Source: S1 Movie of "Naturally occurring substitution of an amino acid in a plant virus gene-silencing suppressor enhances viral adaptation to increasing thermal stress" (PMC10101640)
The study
P0 is a viral protein that suppresses the plant's RNA silencing defence. The authors compare P0 from different virus isolates and altered versions of it, by expressing them in leaves of Nicotiana benthamiana, to find out why the isolates differ.

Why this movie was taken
It accompanies still confocal images of where P0 variants are found in leaf cells. Leaves were infiltrated with Agrobacterium carrying a construct for GFP-P0-NY, that is, GFP fused to the N-terminus of P0 from the New York isolate's infectious clone. Green is GFP fluorescence and reports the fusion protein; there is no other colour or marker. It is a single panel, filmed by confocal microscopy 2 days after infiltration. There are 20 frames; the time between frames is not given and no clock is printed. Scale bar 50 µm.

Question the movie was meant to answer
Where in the leaf cells is the GFP-P0-NY signal, what form does it take, and does it move or change over time?

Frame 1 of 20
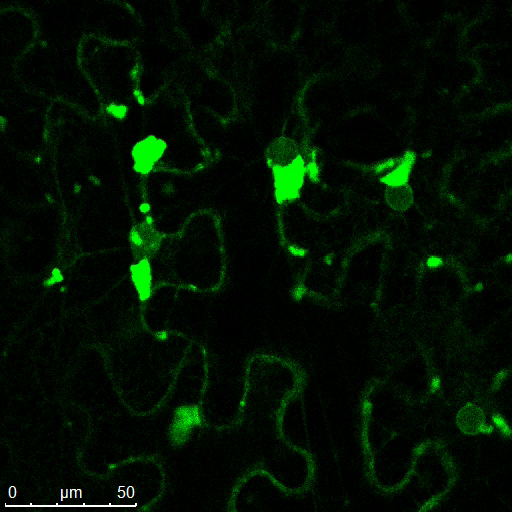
These are epidermal pavement cells of an *N. benthamiana* leaf, interlocking jigsaw cells in which a large central vacuole squeezes the cytoplasm into a thin layer along the wall, with strands crossing the vacuole and a pocket around the nucleus. In such cells, actin and myosin normally drive streaming that carries organelles and small particles along these routes. Agrobacterium has delivered the GFP-P0-NY gene, and the cells have had two days to make the protein. P0 proteins of related viruses carry an F-box-like motif that binds the host ubiquitin-ligase component SKP1, and several trigger loss of ARGONAUTE1, the core of the silencing complex, by a route that involves autophagy; how SKP1 binding contributes is debated [PMC6593998]. Where P0 gathers may therefore bear on how it works.

Here the fusion is unevenly distributed. A dim pool lines the wavy cell margins and fine strands, consistent with cytoplasm, while much more protein is concentrated in bodies ranging from small puncta to irregular masses about 15–19 µm long and 7–12 µm wide. Several large masses press against round, faintly labelled discs about 11 µm wide, probably nuclei, so the protein seems to collect beside the nucleus more than inside it. The masses are saturated, hiding any internal structure. They could be aggregates of overexpressed protein or organised inclusions. Later frames can test whether the bodies move.

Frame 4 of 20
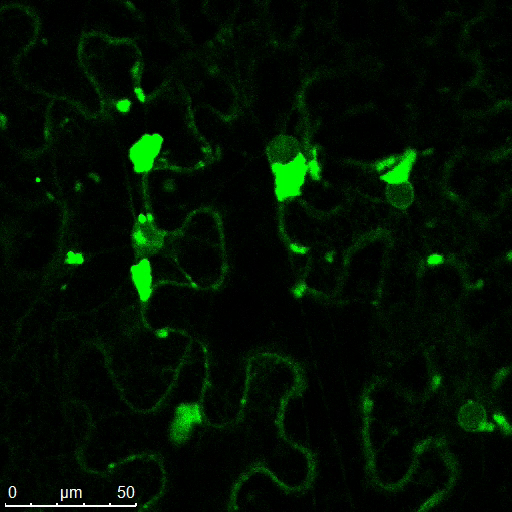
The smaller bodies travel while the large masses stay put, so P0-NY sits in particles that the cytoplasm can carry. A lobed cluster moves about 10 µm along the line of a thin strand toward the nucleus of the left-hand cell, briefly becoming more compact on the way. A round body just above that nucleus travels about 5 µm toward it within two frames, then pauses beside a second, stationary body; the two touch but have not visibly fused. Another body near the upper wall stays in place but loses a side lobe and looks rounder, because the lobe left the focal plane, moved off or rotated out of view.

Neighbouring bodies move by different amounts and some pause, which fits actin–myosin streaming better than drift of the leaf, although actin is not labelled. Being carried need not mean binding a motor: in *N. benthamiana*, inert inclusions of a foreign protein are also swept along by myosin-dependent streaming [PMC4591342]. A strand leaving the nucleus also becomes clearer, either remodelled or brought into focus. The big perinuclear masses barely change, perhaps because they are too large or too tightly held to be carried. Arrivals at the nucleus could feed them, but no merger is seen.

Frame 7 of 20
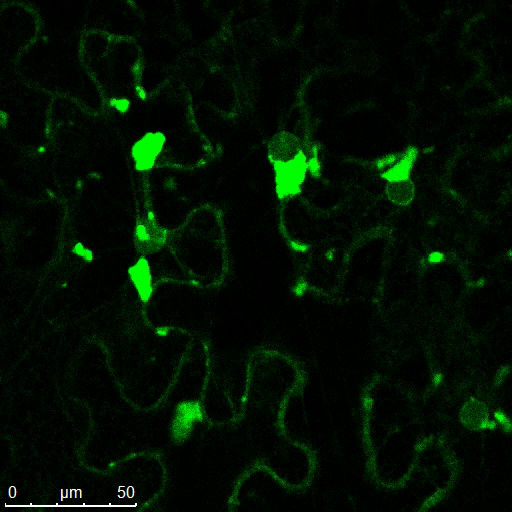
A small P0-NY body now moves across the nucleus of the left-hand cell and meets another lying there. The round body leaves its stationary partner at the top of the nucleus, travels about 5–6 µm and runs onto the patch already present, so the two now share one elongated outline. The partner stays behind, so contact alone does not make these bodies stick. The shared outline is smaller than the two bodies were apart, which suggests one lies partly above the other rather than simply beside it; in saturated signal a true fusion with compaction would look the same. Gathering at the nucleus could feed the perinuclear masses, but the largest masses show no clear growth.

The lobed cluster moves another 3–4 µm toward this nucleus and stretches into two lobes again, so its earlier compaction was probably reversible deformation or rotation. A tiny punctum near the left edge, probably the same particle throughout, starts slowly, then covers 6–9 µm per frame and changes direction. Such uneven travel again suggests streaming, whereas the large masses barely move.

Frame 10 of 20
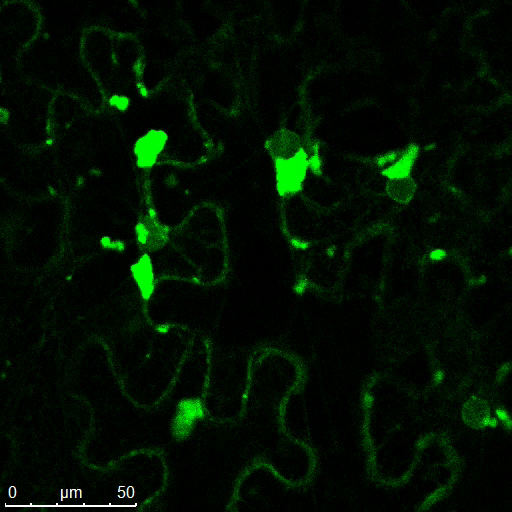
The cytoplasm is still carrying the lobed P0-NY cluster toward the nucleus of the left-hand cell, now faster. It covers about 11 µm in steps that lengthen from roughly 2 to 5 µm per frame, but has not yet arrived. Its two lobes swing into line and pull apart until only a narrow neck links them. It therefore behaves like a loose chain of smaller bodies that the flow, or uneven motor pull, can stretch, rather than one rigid aggregate.

The two bodies that met on this nucleus now look like one passing over the other. Their shared outline lengthens downward and gains a notch: the upper part sits where the original patch was, while the lower part advances toward the large mass. So they probably overlap in depth or slide along each other without coalescing. The partner left behind has still not moved. A small body beside the central nucleus comes away from the large mass there and climbs about 4 µm along the nuclear edge, so material next to a mass is not always bound to it.

The body near the upper wall shows its side lobe again, so its earlier rounding was not lasting compaction. The largest masses keep their shape and size, moving mostly with the whole field by about 1 µm, so they remain anchored and show no visible growth.

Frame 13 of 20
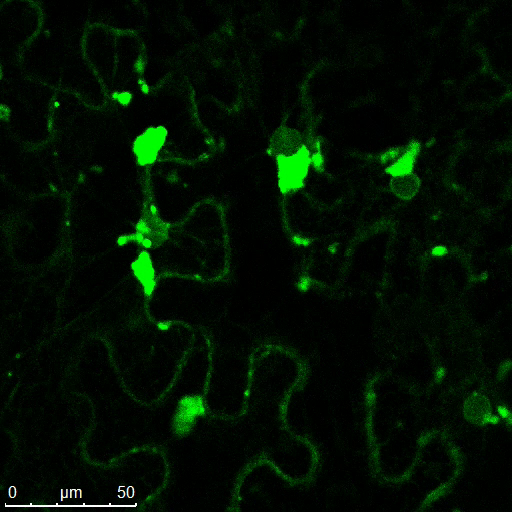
The lobed P0-NY cluster has reached the left-hand cell's nucleus and been held there. It advances about 4 µm, then 2–3 µm, then almost stops as its leading lobe lodges among the bodies at the nuclear edge, while its trailing lobe stays outside on a stretched neck. The flow probably delivers bodies to this crowded perinuclear pocket, where packing or tethering arrests them.

Before the cluster arrives, a round body comes clear of the lower end of the patch on this nucleus and edges on toward the large mass without joining it. The patch left behind has the slanted shape and position it had before the two met, and the emerging body is about as round and large as the one that came in from above. The simplest reading is that one small body crossed the nucleus, passing over a stationary patch, and continued the same way, so the meeting was contact or overlap, not fusion; an exchange of material cannot be excluded. Two neighbours with such different behaviour suggest that some bodies are tethered while others remain free to move.

Elsewhere, a punctum along the left cell's margin barely moves, then jumps roughly 9 µm in one frame, so streaming continues while the cluster stalls. The small body at the edge of the central nucleus turns back toward its mass. The largest masses remain unchanged.

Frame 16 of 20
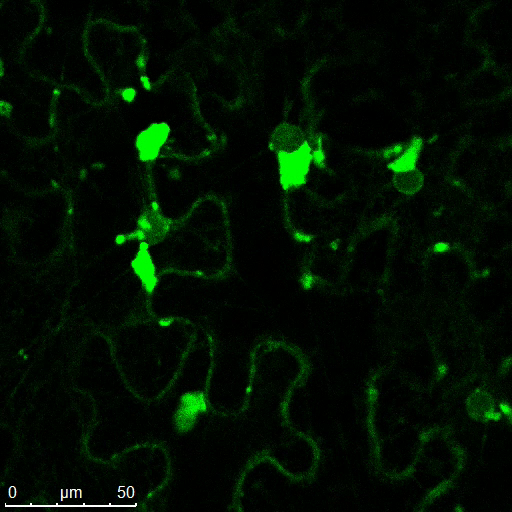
A small P0-NY body now reaches one of the large masses, giving the first direct hint of how such masses could be fed. The rounded body that crossed the left-hand cell's nucleus moves a further 3 µm or so relative to the tissue, closes the gap by frame 15 and stays seated on the mass. Its whole path, about 20 µm since the first frame, leads from the strand above the nucleus, past two stationary bodies, to this mass. A constriction still marks the junction, so this is docking or close overlap rather than proven fusion, and this same body has already touched others without staying.

The lobed cluster stays caught at the nuclear edge, its outer lobe held on a thin neck. The body near the upper wall loses its side lobe again and looks round, as it did earlier; because this look reversed before, rotation or a lobe moving out of focus is more likely than compaction. A punctum on the left cell's margin moves 3–4 µm in one frame and then pauses, so intermittent transport continues. On a strand farther out in the same region, one punctum catches up with another that hardly moves, which again argues against bulk drift.

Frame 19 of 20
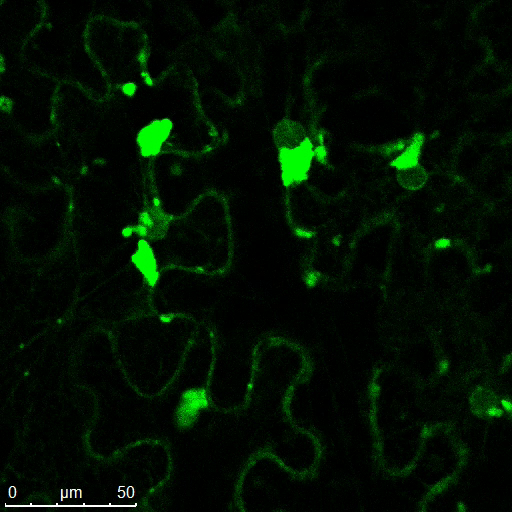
P0-NY bodies are still being gathered beside nuclei, and the one docked on a large mass now sits closer to it. On the mass below the left-hand nucleus, the constriction at the junction fills in, leaving one smooth outline. The mass and body together keep an outline about 10% larger than the mass had before docking, roughly the size of the added body, while another large mass in the same field shows no such step. This fits growth by accretion of small bodies, but saturation and a slow tilt of the mass could hide a boundary, so mixing is not shown. A small body on the central nucleus slips about 4 µm along its edge to the neighbouring mass, then can no longer be distinguished; it was hidden beside the same mass earlier and came away again, so this is not proof of joining.

The trapped cluster's outer lobe moves about 2–3 µm inward as its neck shortens, perhaps pulled by flow, motors or a recoiling link, but its lobes stay distinct. On a thin strand to the left, probably one punctum travels about 17 µm toward the left-hand nucleus in steps of roughly 9, 5 and 3 µm, pulling away from a neighbour that stays put on the same strand. Behind them a third punctum comes in from the edge of the field at about 14 µm per frame. Transport thus continues while the big masses remain anchored.

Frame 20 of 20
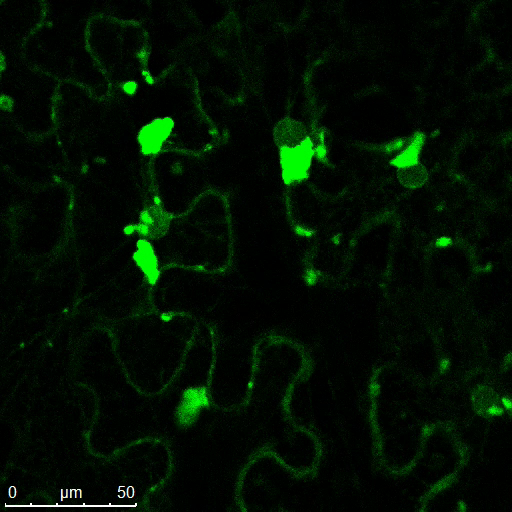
Streaming keeps moving small P0-NY bodies to the end, while the perinuclear masses stay anchored. On the thin strand toward the left-hand nucleus, the leading punctum advances about 4 µm. The punctum behind it comes about 14 µm from below, continuing the pace and roughly the direction of its previous step, so it is probably one particle carried quickly, while a third on the strand hardly moves. Neighbours moving so differently fit intermittent actin–myosin transport better than bulk drift.

The trapped cluster remains held at the nuclear edge with its lobes distinct. A slight shoulder can be seen again where the small body sits on the mass below, so the body is probably still separate and docked, although it has stayed there since its arrival and the larger joint outline persists.

Overall, P0-NY occupies a dim cytoplasmic pool, faintly labelled nuclei, mobile bodies and stationary perinuclear masses. One body was followed across a nucleus to a mass, which it enlarged by about its own size; other large masses showed no clear growth. Delivery and capture probably help build these masses. The movie cannot tell active silencing suppressor from overexpression aggregate.

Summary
Leaf epidermal cells expressing GFP-P0-NY hold the protein in a dim cytoplasmic pool, faintly labelled nuclei, small mobile bodies and large, nearly stationary masses, several pressed against nuclei. The frame interval is unknown, so no speeds can be given. In frames 1–10, a lobed cluster travels along a thin strand toward the left-hand cell's nucleus, stretching and compacting on the way. By frame 12 its leading lobe is caught at the nuclear edge, and it stays there to frame 20 with its lobes distinct. A small round body comes down onto the same nucleus, passes over a stationary patch (frames 6–10), comes clear of it by frame 11 and docks on the mass below by frame 15, a path of about 20 µm. The mass and docked body keep an outline about 10% larger to frame 20; fusion is unproven. Small puncta jump and pause through frame 20. Actin–myosin streaming probably carries them, as it carries inert protein inclusions in the same plant [PMC4591342], while size or tethering probably holds the masses. These otherwise show no clear growth and move mostly with the slowly drifting field, apart from small shifts and tilts.

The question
The movie answers it partly. It clearly shows the forms of the signal and that small bodies move (cluster, frames 1–13; round body, frames 1–15; strand puncta, frames 16–20), while large masses stay in place (frames 1 and 20). Small bodies touch, pass one another and dock, but overall distribution hardly changes. Location is less certain: nuclei and cytoplasm are recognised by shape alone, and faint nuclear signal could include cytoplasm above or below. Saturation hides internal structure and possible fusion. One construct, without an untagged-GFP control or other isolates here, cannot show what is specific to P0-NY or whether the bodies matter for silencing suppression. Related P0 proteins can differ in location: that of pepper vein yellows virus is mainly nuclear [PMC8475269].

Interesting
1. Bodies link and stretch on narrow necks without rounding into one (frames 10–20), and one passes across another and leaves it with its shape unchanged (frames 6–11). They may be gel-like or solid rather than liquid, or lie at different depths; moderately sure that they do not readily coalesce. Unsaturated three-dimensional imaging and FRAP (fluorescence recovery after photobleaching) would test this.

2. The perinuclear region captures some passing bodies (frames 12–20), perhaps resembling the aggresomes of animal cells. Capture is well supported for the cluster and the docked body; the mechanism is a guess. Capture is not automatic: a small body beside the central nucleus leaves its mass and climbs the nuclear edge (frames 7–10), then returns by frame 17. Not every large mass has a visible nucleus beside it. Actin, microtubule and ER markers, latrunculin or oryzalin treatment, and ubiquitin and ARGONAUTE1 labelling could separate crowding, tethering and protein-disposal or silencing-related sites.

3. A body about 5–6 µm wide at the far left edge looks ring-like, with a dimmer centre (clearest in frames 14–17, once drift has brought more of it into view). P0-NY might coat an organelle such as a plastid, or form a hollow inclusion; low confidence, since it is a single example. Z-stacks with chlorophyll autofluorescence and membrane markers would distinguish these.

